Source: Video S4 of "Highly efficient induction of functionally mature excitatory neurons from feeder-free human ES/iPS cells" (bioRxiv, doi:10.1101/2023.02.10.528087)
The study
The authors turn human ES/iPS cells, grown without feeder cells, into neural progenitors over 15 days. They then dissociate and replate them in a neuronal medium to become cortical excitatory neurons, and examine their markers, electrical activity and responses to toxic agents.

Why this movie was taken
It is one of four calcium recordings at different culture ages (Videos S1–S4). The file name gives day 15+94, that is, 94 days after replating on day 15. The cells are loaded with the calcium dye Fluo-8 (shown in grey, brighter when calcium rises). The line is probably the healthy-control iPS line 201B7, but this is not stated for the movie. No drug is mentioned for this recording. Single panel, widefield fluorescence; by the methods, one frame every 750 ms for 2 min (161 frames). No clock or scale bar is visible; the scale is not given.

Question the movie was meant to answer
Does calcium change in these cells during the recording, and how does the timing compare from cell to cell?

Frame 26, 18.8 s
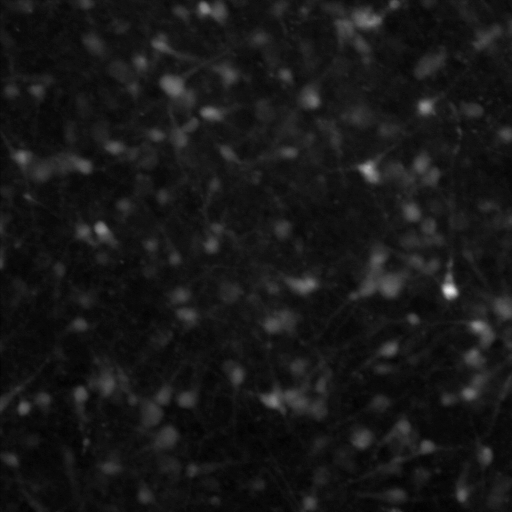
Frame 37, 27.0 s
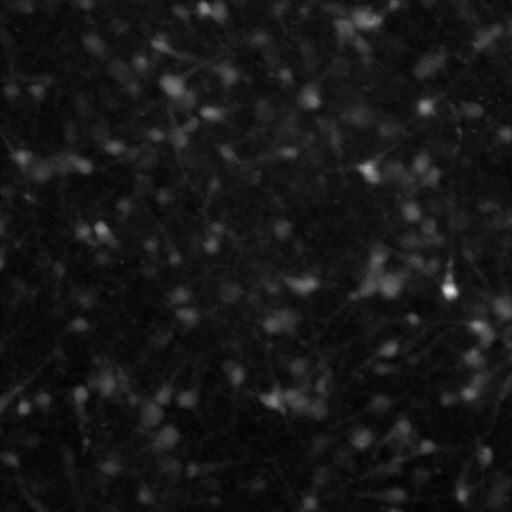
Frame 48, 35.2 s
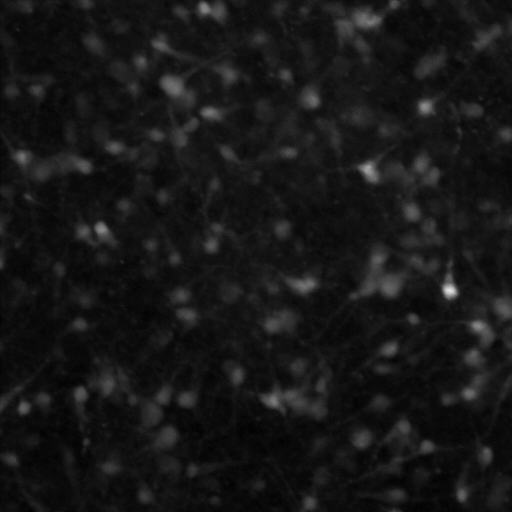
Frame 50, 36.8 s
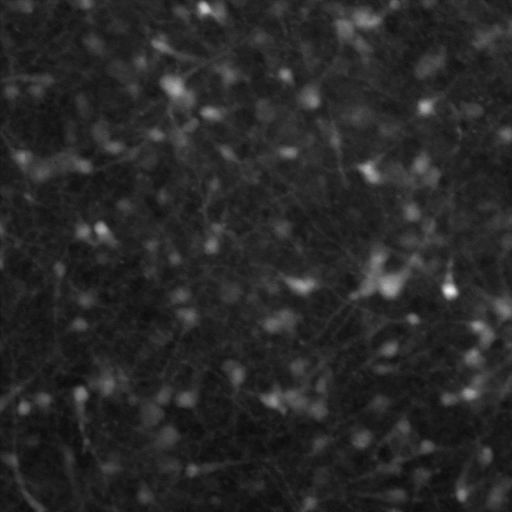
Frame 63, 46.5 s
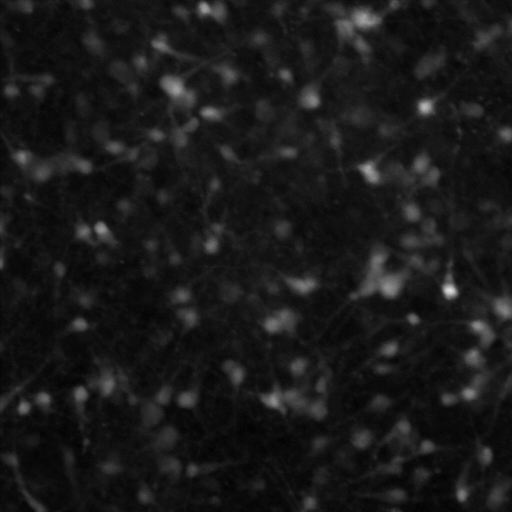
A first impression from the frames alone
The exceptional fourth burst followed a short wait, so extra recovery does not explain its size. Seen: the fourth burst climbs from 36.0 s to about 39.0-39.8 s and reaches about twice the mesh rise of any earlier burst, whereas the others take one or two frames. It began only 8.25 s after the third, among the shortest gaps in the film. The ninth burst also followed a gap of about 8.25 s and stayed ordinary, so a short gap alone does not trigger it. Known: simple synaptic-depletion models usually link longer rest to stronger bursts. Inference: the network may have two burst modes. One is brief and self-terminating. The other is prolonged, perhaps through NMDA-receptor plateaus, several fused reverberations, chance failure of inhibition, or recruitment of an extra cell group. The start looks ordinary in the first frame, and the two modes diverge only afterwards. One example cannot show that the modes are distinct.

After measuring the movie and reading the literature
One outsized network burst followed a short rest
In one two-minute film of human stem-cell-derived neurons that flash together about every ten seconds, one of eleven flashes lasted several times longer than the rest without a longer rest before it, and the next flashes were late and weak.

What is untested comes first. One long burst among eleven, in one field, cannot show two burst modes, and no drug or fast recording is available to identify a mechanism.

The outsized fourth burst itself is real. It begins at 36.0 s and climbs until 39.0-39.75 s, reaching 25.6 grey levels above baseline against about 12 in its three predecessors; the other ten bursts peak within two frames. There is no drift or splice, and neurites and cell bodies brighten in a structured pattern.

Its size comes mainly from duration. After dye decay is removed, an ordinary burst is an impulse of one frame or two, whereas the fourth keeps up strong drive for five to seven frames over a wide range of assumed decays. The first two frames carry the ordinary spatial pattern (r=0.91). The likely reading is a burst that started normally and did not stop. Whether it was one sustained discharge or several fused ones cannot be seen at 80 ms every 750 ms.

The point about rest holds within this film. Three of ten bursts followed the shortest gap, 8.25 s, and two of those three were ordinary. The longest gap, 18.75 s, came straight after the giant event and preceded the smallest burst; drive then grew over the next five bursts. That suggests depression left by the giant event, but it is one sequence, the recovery time (55 +/- 34 s) is loose, and burst size does not generally predict the next gap.

Recruitment of extra cells is weak as a cause. In the fourth burst 42 of 256 cell bodies exceeded a linear prediction by over 25%, but 6-29 did so in eight ordinary bursts. The 42 start on time and exceed prediction only from the third frame, so any recruitment follows the long burst.

None of the three younger films has a large multi-frame event. This is weak evidence: the age differs, and the small fluctuations of the day 15+36 film could not be told from lamp flicker.

The preprint reports only synchronized flux for this video; its raster is from the younger culture. Seconds-long bursts followed by depression are known in small rat networks, and fragmented bursts in human iPSC-derived networks. What is left as new is one spontaneous human example with no longer rest before it: a single new case of a known kind. A long, fast recording would show whether it recurs.

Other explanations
1. Fusion of several ordinary bursts: not separable from a sustained burst at 0.75 s sampling, and included in the 80% class.
2. An extra cell group causes the long burst: about 5%. In burst 4, 42 of 256 somata exceed a linear prediction by over 25%, and 157 of 256 lie within 10% of it. Against a special group: 6-29 of 256 exceed the same limit in eight held-out ordinary bursts, and 6-12 of the 42 do so there too. The 42 begin as predicted (frame 49: 6.6 seen, 7.5 predicted; frame 50: 17.7, 17.0) and exceed only from frame 51, so they follow rather than start it. They were selected on burst 4 itself, the prediction is extrapolated about threefold, and cell type is unmarked.
3. Lamp, focus, motion or handling artefact: about 3%. Patterned signal and no drift; an unseen chemical or mechanical disturbance remains possible.
4. Longer rest before it: under 5%. Measured gap is among the shortest; 2 of 3 such gaps gave ordinary bursts.
5. Tail of one continuous size distribution rather than a second mode: cannot tell with one event; compatible with the main explanation.

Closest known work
Nearest opened: PMC4446271 (passages). Small rat hippocampal networks give bursts of 1-4 s; a second burst is much shorter after 5 s and unchanged after more than 35 s. Same: seconds-long burst and after-depression. Differs: evoked, small islands. Left as new: only one spontaneous example among short bursts in a human culture, with no longer rest before it.
PMC11589196 (passages): fragmented bursts in human iPSC-derived excitatory networks, mainly patient lines, on MEA; explained by synaptic depression, persistent excitation and slow afterhyperpolarisation.
PMC5665536 (passages): bursts with sub-bursts, started and stopped by a slow depletion variable in the model.
PMC3795681 (passages): series of network spikes followed by long silences under bicuculline; first-spike sizes nearly constant.
PMC3770920 (passages): enzyme-treated cultures turn calcium oscillations into 11-100 s superoscillations.
PMC6739638 (passages): synchronized calcium in human organoid-derived networks; no matching event in passages read.
PMC5802926 (abstract only): superbursts of tens of seconds in hippocampal cultures.

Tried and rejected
Drift, duplicates, uniform flash: rejected. Regional or travelling origin: quadrants alike; half-rise time unrelated to x or y, though 0.75 s sampling could hide a fast wave. Ramp before onset: none (frame 48, 22.65). Larger burst predicts longer next gap: not found. Silent cell group: annulus subtraction suggested 63 cells responding only in burst 4; linear prediction explains most, and repeated controls weakened the rest. My first pair of controls (15 and 3 cells) understated the background, which is 6-29. S3 rises as network bursts: withdrawn, because they cannot be told from flicker or chance peaks. Decay factor as the cause of the plateau: rejected over 0.60-0.80.

